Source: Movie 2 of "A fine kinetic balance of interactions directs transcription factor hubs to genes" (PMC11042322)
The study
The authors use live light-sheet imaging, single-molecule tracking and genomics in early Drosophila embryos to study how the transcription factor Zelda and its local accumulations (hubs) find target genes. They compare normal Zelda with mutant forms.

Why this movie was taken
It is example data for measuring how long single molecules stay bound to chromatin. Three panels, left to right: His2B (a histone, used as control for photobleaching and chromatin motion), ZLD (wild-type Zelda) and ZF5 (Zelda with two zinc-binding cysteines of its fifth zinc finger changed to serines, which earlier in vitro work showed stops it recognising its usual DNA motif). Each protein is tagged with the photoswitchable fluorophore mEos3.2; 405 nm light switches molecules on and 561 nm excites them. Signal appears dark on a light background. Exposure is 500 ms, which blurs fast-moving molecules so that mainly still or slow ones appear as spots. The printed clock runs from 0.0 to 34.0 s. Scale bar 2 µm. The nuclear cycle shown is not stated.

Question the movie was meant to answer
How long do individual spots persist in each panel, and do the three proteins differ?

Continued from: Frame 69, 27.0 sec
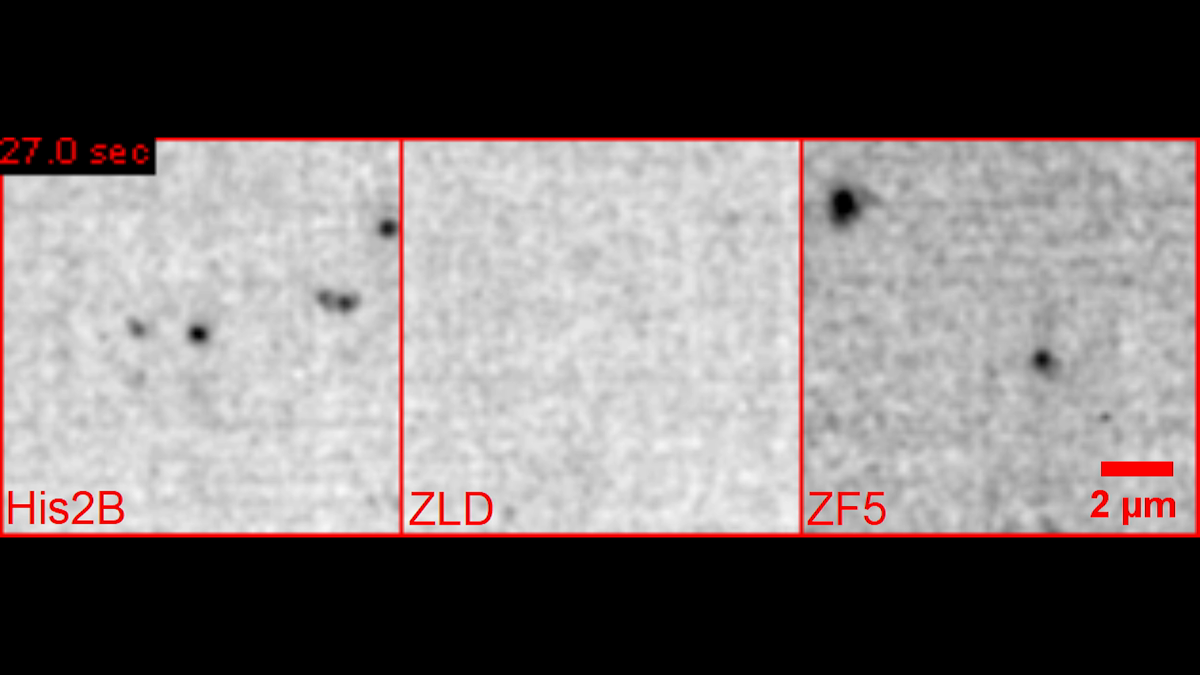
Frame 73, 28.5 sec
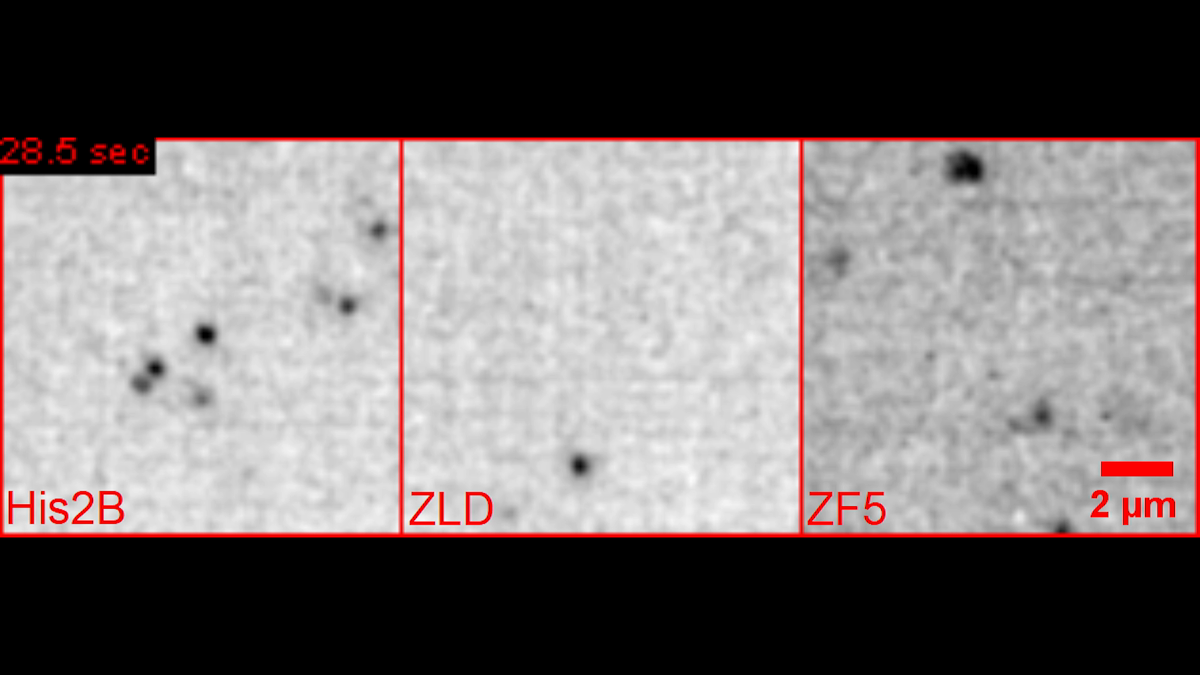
ZF5 loses its two holds quickly. By 27.5 s both mutant molecules have left their places, including the very strong one I suggested was captured. A weak smear about 1.1 µm from that strong one recurs within roughly 0.5 µm through 28.5 s, perhaps the same molecule loosely retained or out of focus, or a different one. No compact ZF5 molecule is visible at 28.0 s. At 28.5 s a very strong, two-lobed signal and dimmer ones appear together, more likely photoswitching than sudden binding; the lobes suggest movement or two close molecules.

Wild-type Zelda has one strong compact molecule at 28.5 s, probably bound. A barely visible smear lay within about 0.3 µm at 28.0 s, so it may have slowed there or switched on late in that exposure.

Histone H2B stays anchored: its strongest molecule drifts about 0.2 µm over 1.5 s. Another appears at 27.5 s and holds within 0.1 µm, while its faint neighbour goes dark at 28.0 s and returns, fitting blinking.

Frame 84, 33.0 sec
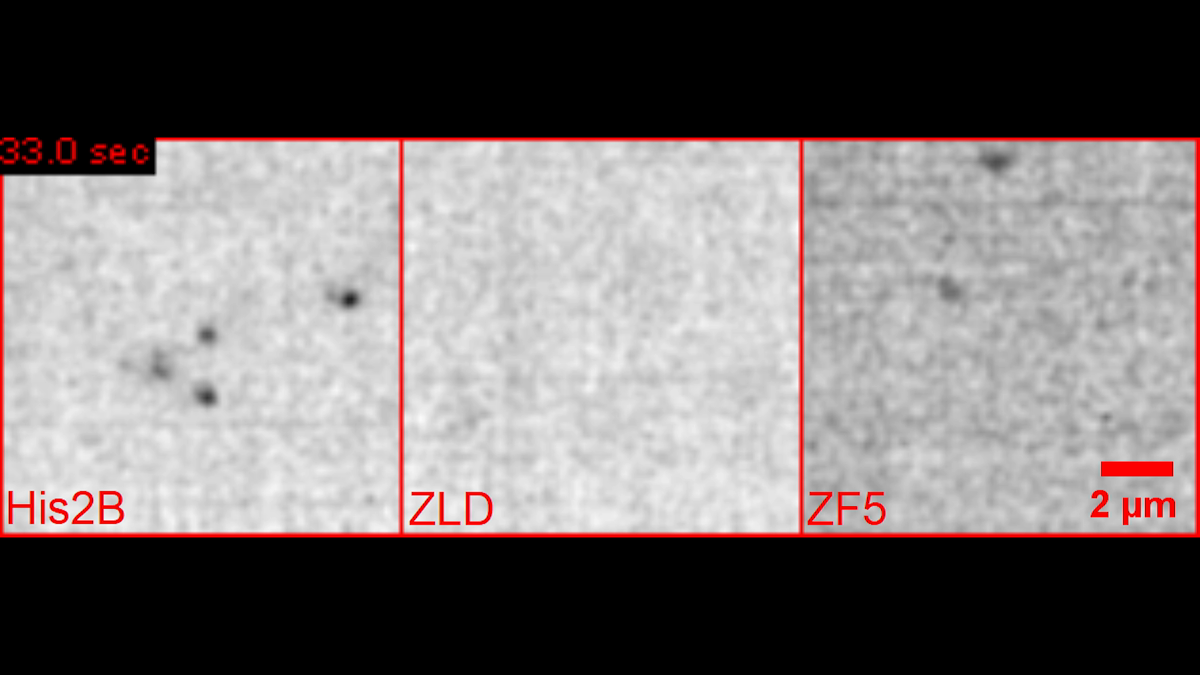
Wild-type Zelda makes its longest visible hold so far, though not an unbroken one. The compact molecule of 28.5 s stays within about 0.2 µm through 30.0 s, the same small drift as histones, so it is probably bound to chromatin for at least 1.5 s. At 30.5 s only a faint, diffuse signal is left; at 31.0 s a strong spot is back within about 0.1 µm, with a faint smear beside it, and by 31.5 s it is gone. One bound molecule blinking would give a stay of 2.5 s, but release and rebinding, or a second Zelda captured at the same place, fit as well.

ZF5 turns over faster here. Two strong compact mutant molecules at 30.0 s are gone from their places by 30.5 s, with dimmer signals about 0.6 µm from each; one had appeared about 0.9 µm from an elongated signal, perhaps a molecule being captured. From 31.5 to 33.0 s two ZF5 signals recur, some steps within 0.2 µm and others 0.4–0.8 µm, more than most histones, suggesting loose retention or replacement.

Three histone H2B molecules remain near their places for the full 4.5 s, one of them at a site that has shown signal in every sampled frame since 21.5 s. A fourth site becomes very strong, then dims sharply at 32.0 s, probably as overlapping fluorophores switch on and off. This Zelda hold is no longer than the 2.0 s ZF5 hold seen earlier unless the gap is bridged, so it does not show motif-dependent binding.

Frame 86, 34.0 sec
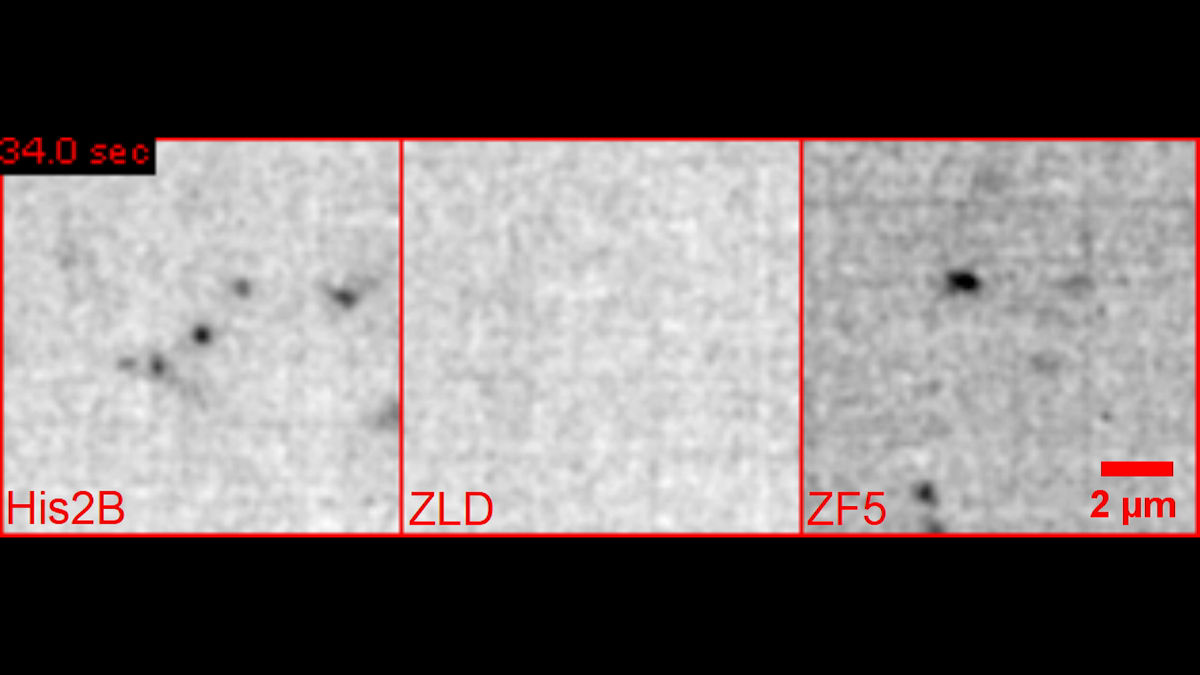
ZF5 ends as it began, with brief holds amid wandering molecules. The weak mutant signal of 33.0 s becomes a strong compact spot within about 0.2 µm at 33.5 s, as if a molecule had settled. A stronger, elongated spot then lies about 0.6 µm away at 34.0 s, more than chromatin motion explains, so it is either a short hop or a second molecule. Nearby, two parallel streaks up to about 1 µm long at 33.5 s leave only faint smears, suggesting mobile protein. A compact spot near the lower edge is newly captured or switched on.

Five histone H2B sites stay within about 0.2 µm, including one that brightens at 33.5 s; another histone is still strong at 33.5 s and then vanishes in one step, as a single fluorophore bleaching or blinking would.

Wild-type Zelda shows no molecule. Overall, histones persist far longest, some sites giving signal for over 12 s, while unbroken holds reach only 1.5 s for wild-type Zelda and 2.0 s for ZF5. So few long tracks cannot rank the two Zelda forms.

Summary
Histone H2B is built into nucleosomes, whereas Zelda searches chromatin through repeated, short binding, so sparse photoswitched molecules show anchored histones alongside passing Zelda. His2B molecules drifted only a few tenths of a micrometre. Two sites gave signal in every sampled frame for over 12 s (17.0–30.5 s and 21.5–34.0 s), though neighbouring fluorophores may have contributed. Others returned in place after dark gaps (12.0–13.5 s, 16.0–17.0 s, 19.5–21.0 s), fitting mEos3.2 blinking, which elsewhere recurs over seconds [PMC7536177], more than release.

Wild-type Zelda showed few molecules, most for one sampled frame. Its longest unbroken hold was 1.5 s (28.5–30.0 s); after a blank frame a spot was back in place at 31.0 s. Another lasted about 1 s (21.5–22.5 s).

ZF5 mixed compact spots, probably retained molecules, with smears that suggest movement during exposure. Its longest hold was 2.0 s (4.0–6.0 s), and a strong molecule seemed to come loose at 21.0–22.0 s. Losing motif recognition therefore does not abolish brief retention. New spots could be captures or fresh photoswitching, and empty panels do not mean unbound Zelda.

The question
Partly answered. Linking spots frame to frame, His2B runs average about 2.5 s and reach 13.5 s. Zelda runs average about 0.7 s and reach 1.5 s, or 2.5 s if the 30.5 s gap is one blinking molecule. ZF5 runs average about 0.6 s and reach 2.0 s. Two-thirds of His2B runs outlast one frame, against about a fifth for Zelda and a seventh for ZF5. The histone–Zelda contrast is clear; the ZLD–ZF5 difference is within chance here. Earlier tracking, corrected with histone loss, put specific Zelda binding near 5.6 s [PMC6307861], longer than any unbroken Zelda track here. Bleaching, blinking and focus loss can all end a spot, so many tracks, corrected with the His2B decay, are needed.

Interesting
1. A ZF5 molecule can hold one place for 2 s (4.0–6.0 s). Nonspecific DNA contacts, remaining fingers or protein partners in hubs could retain it. I am fairly sure of the retention, unsure of its cause. Test: track mutants lacking all DNA-binding fingers or the disordered regions.

2. Zelda signals return to the same places more often than scattered molecules would: one site at 5.5 s, 7.0–7.5 s and 28.5–31.0 s, within about 0.3 µm, and a dim mark at 0.5, 12.0–12.5 and 15.0–15.5 s. ZF5 spots also recur within 1–5 s. These may be hubs or favoured sites that capture molecules repeatedly, or the same held molecule blinking. Confidence is moderate for the recurrence, low for hubs. Test: track mEos3.2 molecules while imaging hubs in a second colour, with a dye that does not blink.

3. Neighbouring histones usually drift by about 0.2 µm or less over a second, not all in the same direction (13.5–14.5 s). Chromatin may move locally, setting a limit for calling Zelda bound; Zelda's 0.4 µm shift at 20.0–20.5 s exceeds it. Confidence is moderate for the drift, low for independent motion, since localisation error contributes. Test: two-colour tracking of Zelda and a nearby tagged locus.

